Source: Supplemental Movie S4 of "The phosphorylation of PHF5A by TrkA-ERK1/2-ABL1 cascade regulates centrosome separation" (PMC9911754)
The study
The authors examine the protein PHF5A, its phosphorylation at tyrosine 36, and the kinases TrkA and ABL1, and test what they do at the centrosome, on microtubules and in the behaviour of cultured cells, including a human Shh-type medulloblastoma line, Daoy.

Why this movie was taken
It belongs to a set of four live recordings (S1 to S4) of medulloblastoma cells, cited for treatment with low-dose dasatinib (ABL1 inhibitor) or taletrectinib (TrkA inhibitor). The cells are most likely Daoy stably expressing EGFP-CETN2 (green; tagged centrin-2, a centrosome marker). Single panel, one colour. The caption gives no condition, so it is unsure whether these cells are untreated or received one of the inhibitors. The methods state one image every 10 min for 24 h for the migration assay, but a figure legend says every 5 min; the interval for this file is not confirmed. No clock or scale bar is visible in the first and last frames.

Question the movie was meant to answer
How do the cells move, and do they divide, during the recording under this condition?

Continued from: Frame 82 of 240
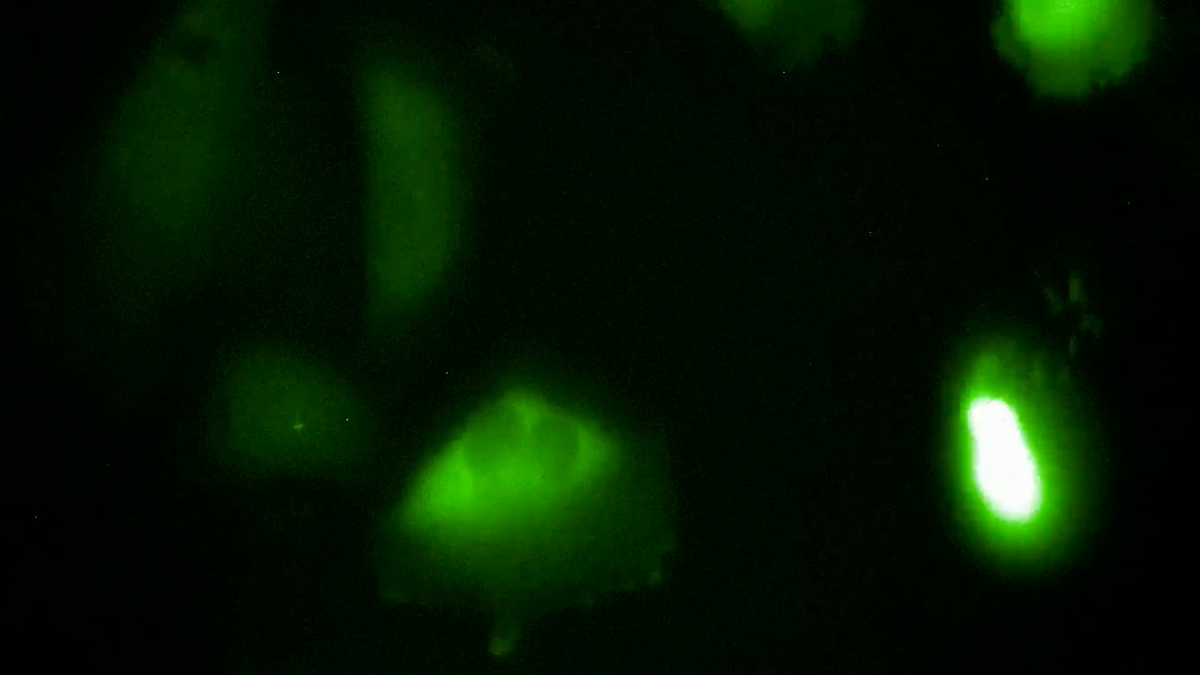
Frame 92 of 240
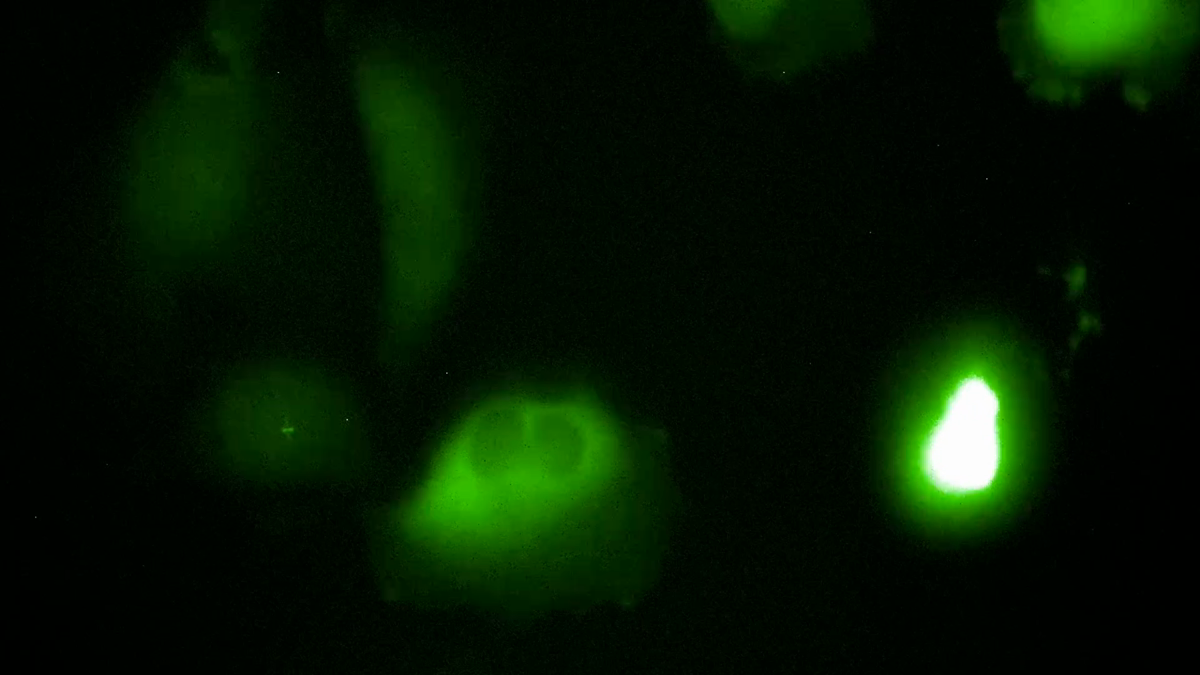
The second rounded cell keeps remodelling its cortex around a weakly anchored end, and it still does not divide. Its slight waist filled out within two or three frames, so it was not a cleavage furrow. The cell then formed a pear with its narrow end toward the old tail, held that shape, and swung its broad end sideways while the narrow end moved less. Uneven actomyosin tension around residual adhesions probably drives this. Mitotic arrest remains possible, since saturation hides any spindle poles. The nearby specks rearrange slightly, so thin, motile membrane is possible as well as residue.

The central cell's pointed rear flattens into a broad edge and its front stalk is eventually withdrawn, while its paired regions stay nearly in place. The pointed rear therefore did not lead to sustained retraction and travel. The oval cell extends its taper again toward the central cell. The faint cell's dot drifts slightly away, reversing its earlier creep. The first rounded cell's rim keeps reshaping, ending with separate knobbed tips consistent with local protrusion or adhesion.

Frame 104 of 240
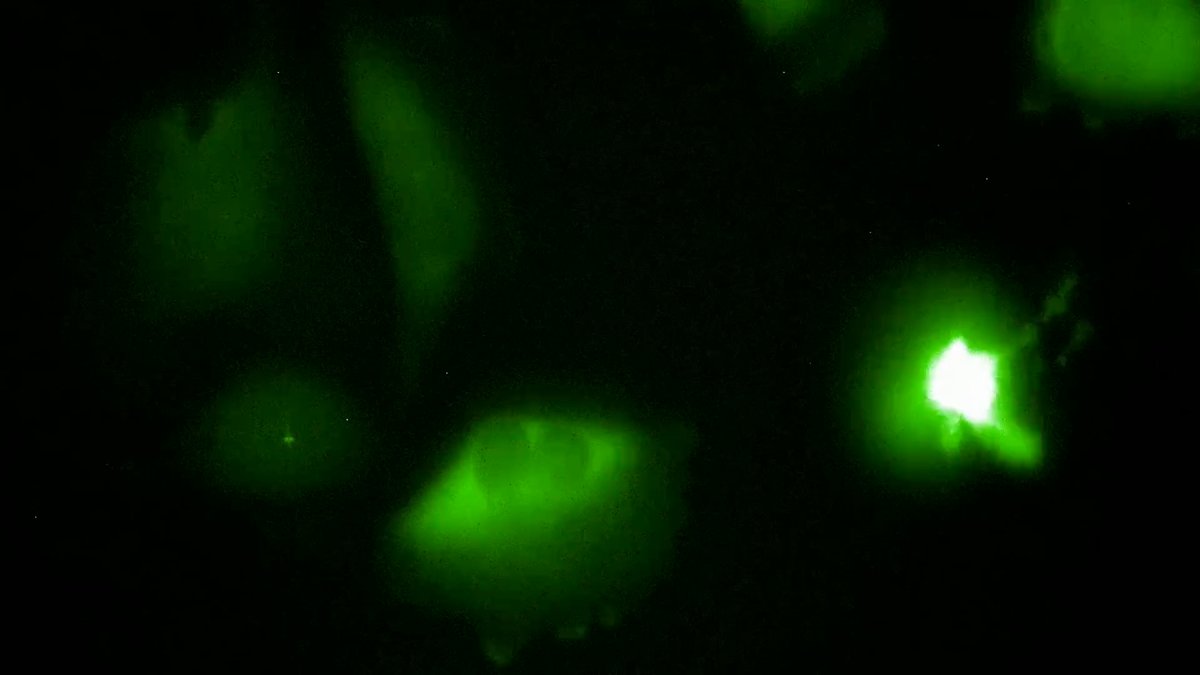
The second rounded cell abruptly breaks its single-body form, the clearest candidate for division so far, though the outcome looks abnormal. Within two frames, roughly 10–20 minutes, two saturated lobes sit side by side, joined by an arched bridge, as in attempted cytokinesis. This comes 38 images after rounding, roughly 3–6 hours, about three times the 11–14 images that clearly dividing cells take in two companion recordings of this study. By frame 95 the lobes are ragged and send out processes, much as dividing cells do there. Here, however, they re-form a compact, angular body with a large blurred lobe that swings around it, probably a bleb or poorly attached daughter above the focal plane. Failed cytokinesis after delayed mitosis, overlapping blebbing daughters, or apoptosis all fit; no two well-spread daughters appear. The specks now line up with a faint beaded strand from the cell, so some may be thin attached membrane rather than pure residue.

The central cell pushes out a pointed front process, and its rear edge and paired regions follow slightly, a small net advance. The first rounded cell shifts sideways and its rim smooths, leaving faint tips. The oval cell lengthens its taper toward the central cell.

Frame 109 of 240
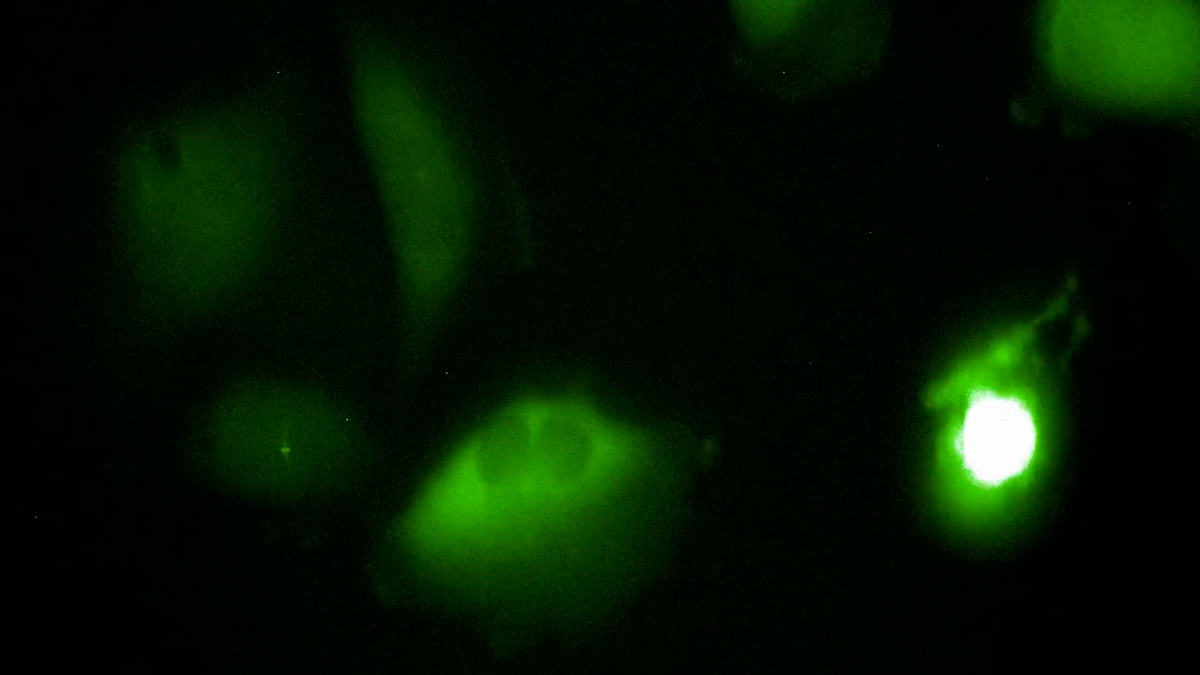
The second rounded cell moves its contents into a side process while remaining a single visible body, which weakens a completed division. Over about two frames the short process beside its angular body fills to saturation, making a club. The body then moves into that end and rounds up within two more, about 10–20 minutes. It leaves thin, ragged membrane at its former position, continuous with the beaded strand. Cortical contraction probably squeezed cytoplasm into a weaker region, with adhesions holding the old membrane back. The specks therefore look more like stretched, partly attached membrane than detached residue. The blurred lobe shifts to the opposite side, so it is probably a mobile bleb, although an out-of-focus daughter or dying cell remains possible.

The central cell withdraws its front process and widens its lamella sideways, with a small knob at one corner. Its paired regions barely move, so the earlier advance was not sustained. The dim cell beside the oval cell closes its marginal notch into a nearly enclosed gap, probably by spreading around it.

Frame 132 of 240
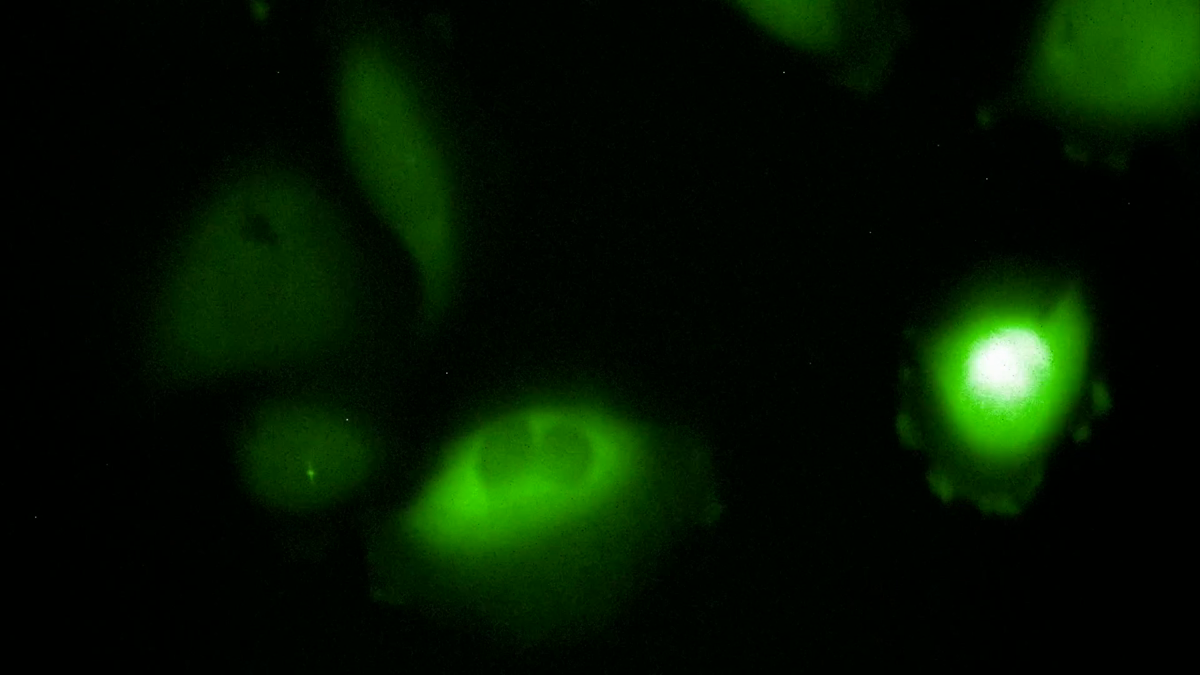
The second rounded cell is re-spreading as one living cell, so its rounding was also reversible and my apoptosis option loses most of its support. It first elongated as a thin skirt gathered around the body. From about frame 121 a ruffled sheet grew on the side of the old membrane strand, and by frame 128 scalloped lobes ringed the cell. Its saturated core has now shrunk, as expected when cytoplasm flattens. Actin protrusion and new adhesions have probably resumed, roughly 6–12 hours after rounding. The blurred lobe blended into the body and no sister emerged, favouring a bleb over a daughter. Mitotic slippage, failed cytokinesis or non-mitotic contraction could all produce this; nuclei cannot be counted.

The dim cell beside the oval cell travels about half its length toward the faint cell. Its dark gap moves with it and now lies inside the margin, so it is probably a vacuole or enclosed hole. The faint cell's body and dot shift together, while the central cell reshapes its lamella with little travel.

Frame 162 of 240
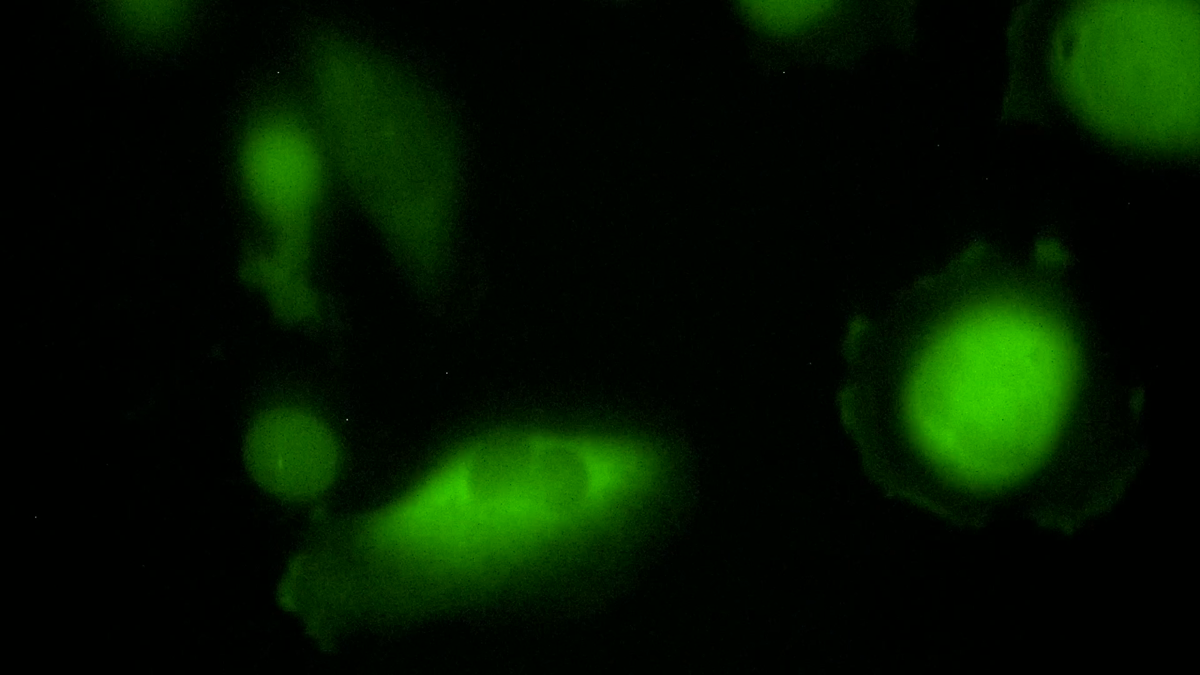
The dim cell beside the oval cell becomes the third to round up, and it too starts to deform without visible division. It stays spread through frame 138, then collapses into a brighter sphere by 142, within 20–40 minutes, and its dark hole disappears. By 157 it elongates, and its still-thick round body now moves away from the faint cell, trailing a ragged tail. This resembles the second cell's movements about an anchored tail while it was round. No paired centrosomes or daughters appear, so delayed mitosis and a non-mitotic contractile collapse both fit; haze around its core probably reflects rounded cytoplasm above focus. The faint cell also contracts into a sharp-edged disc. Its centrosome dot dims and blurs, probably leaving the focal plane as the cell thickens; mitotic entry is possible, but no separated poles are visible.

The second rounded cell completes its recovery: its core drops below saturation by 152 and a scalloped lamella surrounds it, suggesting radial actin protrusion without a front. The central cell withdraws its far-side lamella and concentrates protrusion toward the faint cell, but its paired regions shift only slightly.

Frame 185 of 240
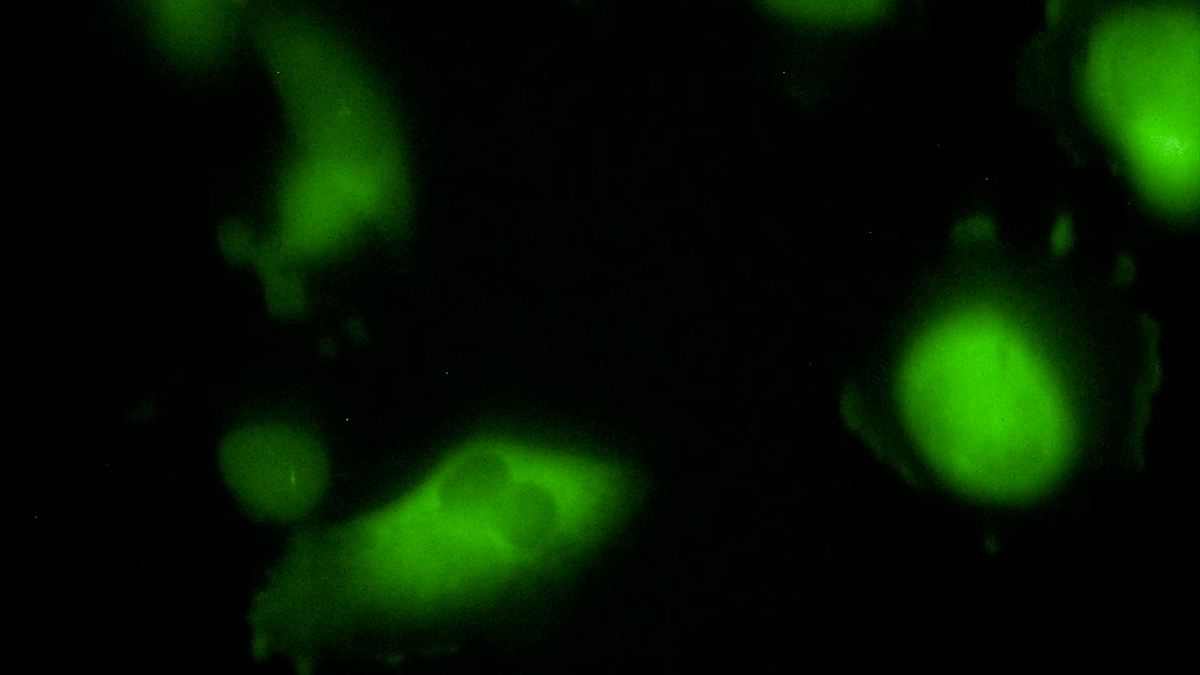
The second rounded cell crawls poorly, probably because its protrusive front travels around its rim. Its lamella is strongest on the side facing the central cell, and by frames 177–181 a broad sheet has built on the side toward the first rounded cell, which then breaks into knobbed tips while the core stays put. Rac-driven actin assembly probably relocates before adhesions can fix an axis.

The third rounded cell swings about its anchored tail, back and forth across the oval cell's end, then loses its round outline there by frame 185. It may be flattening, though overlap obscures its edge. The central cell advances modestly, front, rear and paired regions together, and those regions rotate. The faint cell regains corners around a single elongated centrin focus, probably unresolved centrioles, which weakens my mitotic-entry option.

A bright body enters from the border and is a distinct sphere beside the first rounded cell at frame 181, then overlaps it. It could be a neighbour or an off-field sister; no division is seen.

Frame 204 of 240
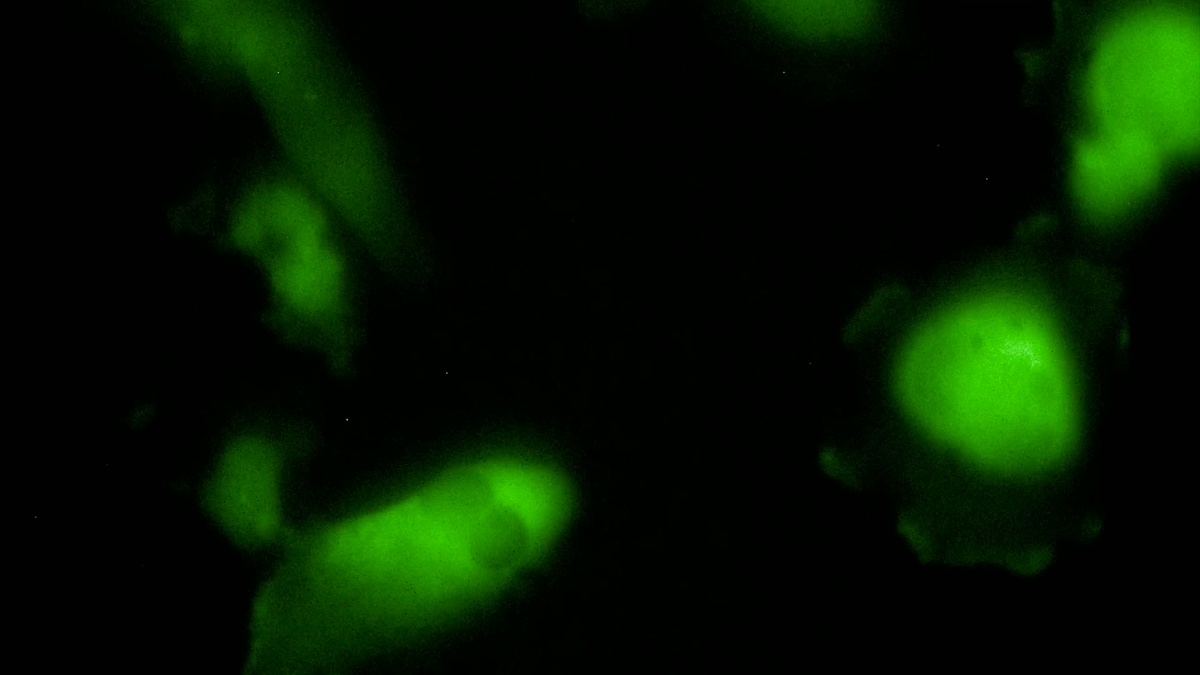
The third rounded cell breaks its single-body form while partly reattaching, a possible mitotic exit. Calling it flattened at frame 185 was premature: it is a sphere again at 188 and overlaps the oval cell until about 195. At 197, after 46 images (roughly 4–8 hours) since rounding, it abruptly becomes an uneven arch; by 198 it lies clear of the oval cell with ragged, ruffled margins at both ends, then curves around a dark notch. The second cell broke up in a similar way. Cortical relaxation at mitotic exit could do this, as could blebbing and renewed protrusion in a non-mitotic cell. The body is still thick and no two separate daughters are visible.

The second rounded cell withdraws its sheet facing the first rounded cell and builds one on the opposite side by 195–204, while its core barely moves. This supports a front that relocates around the rim.

The central cell makes a real, slow advance: its rear blunts and retracts as its paired regions move toward the lamella. The faint cell narrows beside that lamella, and its centrin focus is lost, probably out of focus.

The bright body beside the first rounded cell stays joined or overlapping as it swings inward; a neighbour or bulge fits, and no cleavage is established.

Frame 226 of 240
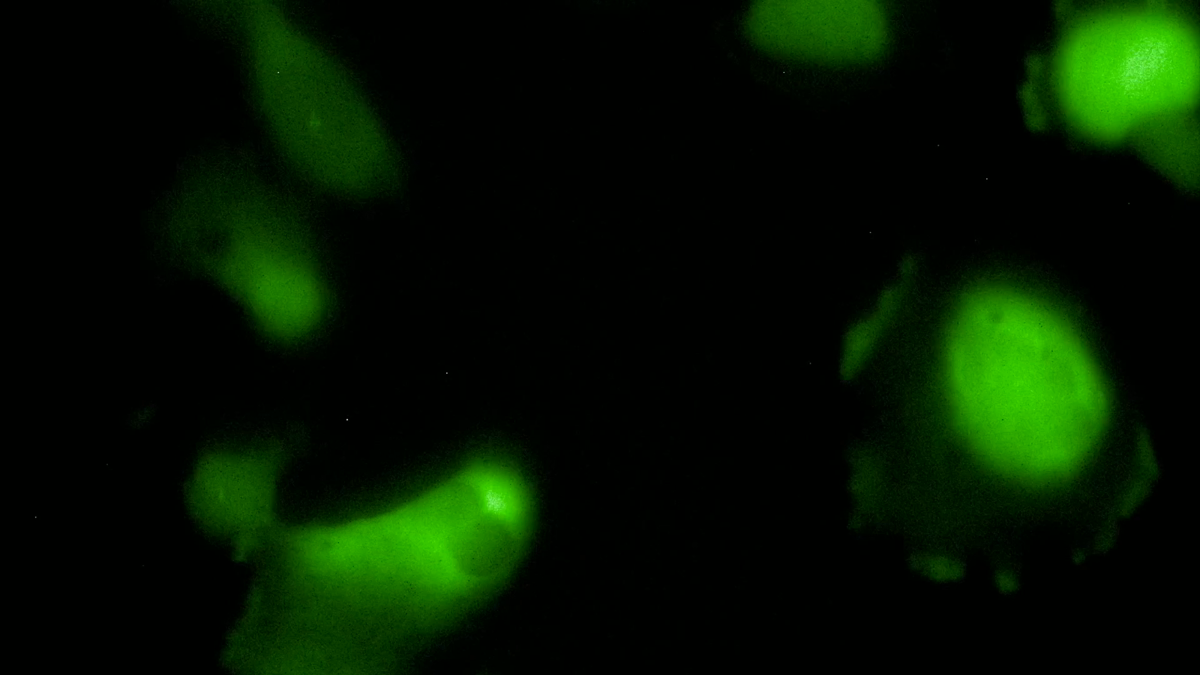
The third rounded cell passes through a two-lobed form that looks like attempted cytokinesis, but ends with one thick body. Two compact lobes with a dark cleft stand side by side from 205 to about 210, 53 images after rounding (roughly 4.5–9 hours). By 215 one side has flattened into a dim sheet around a dark hole, while a bright lobe persists through 226. The hole resembles the vacuole or gap this cell carried before rounding, so uneven re-spreading of one cell, with a furrow that failed, is favoured. Two overlapping daughters are not excluded.

The second rounded cell loses its sheet facing the first and widens its lamella toward the central cell, as its core shifts to the opposite side. This asymmetry could be early polarity, but rim protrusions persist elsewhere.

The central cell's rear retracts slowly toward its paired regions while its front advances, continuing real travel. The oval cell withdraws its taper and keeps a single probable centrosome; the faint cell's centrin focus reappears, supporting focus loss earlier.

Beside the first rounded cell, the bright body tapers and retracts. At 226 a bright, compact core, not saturated as the mitotic-like spheres were, overlaps a dimmer cell: partial contraction of the first rounded cell is possible, but identities are unclear.

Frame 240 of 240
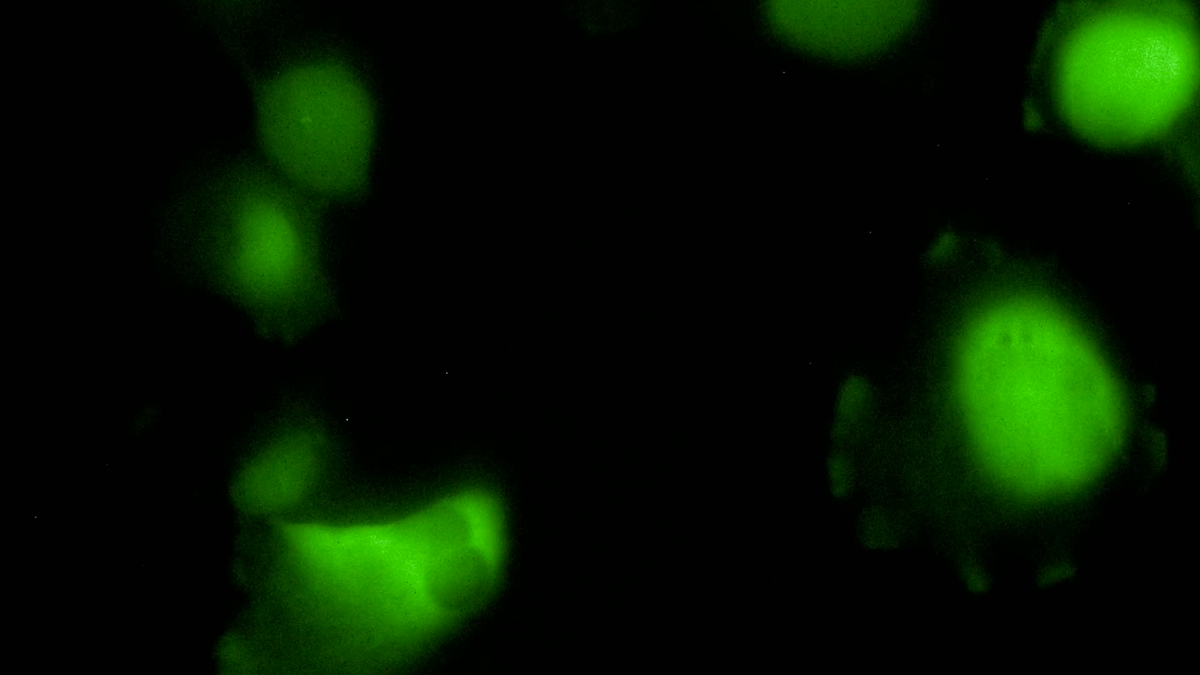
The third rounded cell now re-spreads as one body. Its bright lobe draws into the centre by about frame 230, its dark hole disappears, and a thin skirt with a pointed corner surrounds a single thick core, weakening the two-daughter option I left open. The oval cell shortens and widens abruptly in the last two frames, leaving a faint tether. Its single centrin focus shows no separated poles, so contraction is the safer reading than mitosis.

The central cell keeps pulling its rear and paired regions slowly toward its lamella, while the faint cell pivots along its edge. The second rounded cell swaps one marginal sheet for another with little core movement, so the polarity I suggested at frame 226 did not consolidate. The bright core near the border stays undivided and keeps a thin attached rim.

Overall, the cells protrude vigorously but travel slowly: the central cell's paired regions end about three-quarters of its starting length from where they began. Three cells rounded for a long time, broke briefly into lobes, and then re-spread without clearly separated daughters. Delayed mitosis with failed cytokinesis fits this best, but nuclei were not labelled. Untreated behaviour and inhibitor effects cannot be separated here.

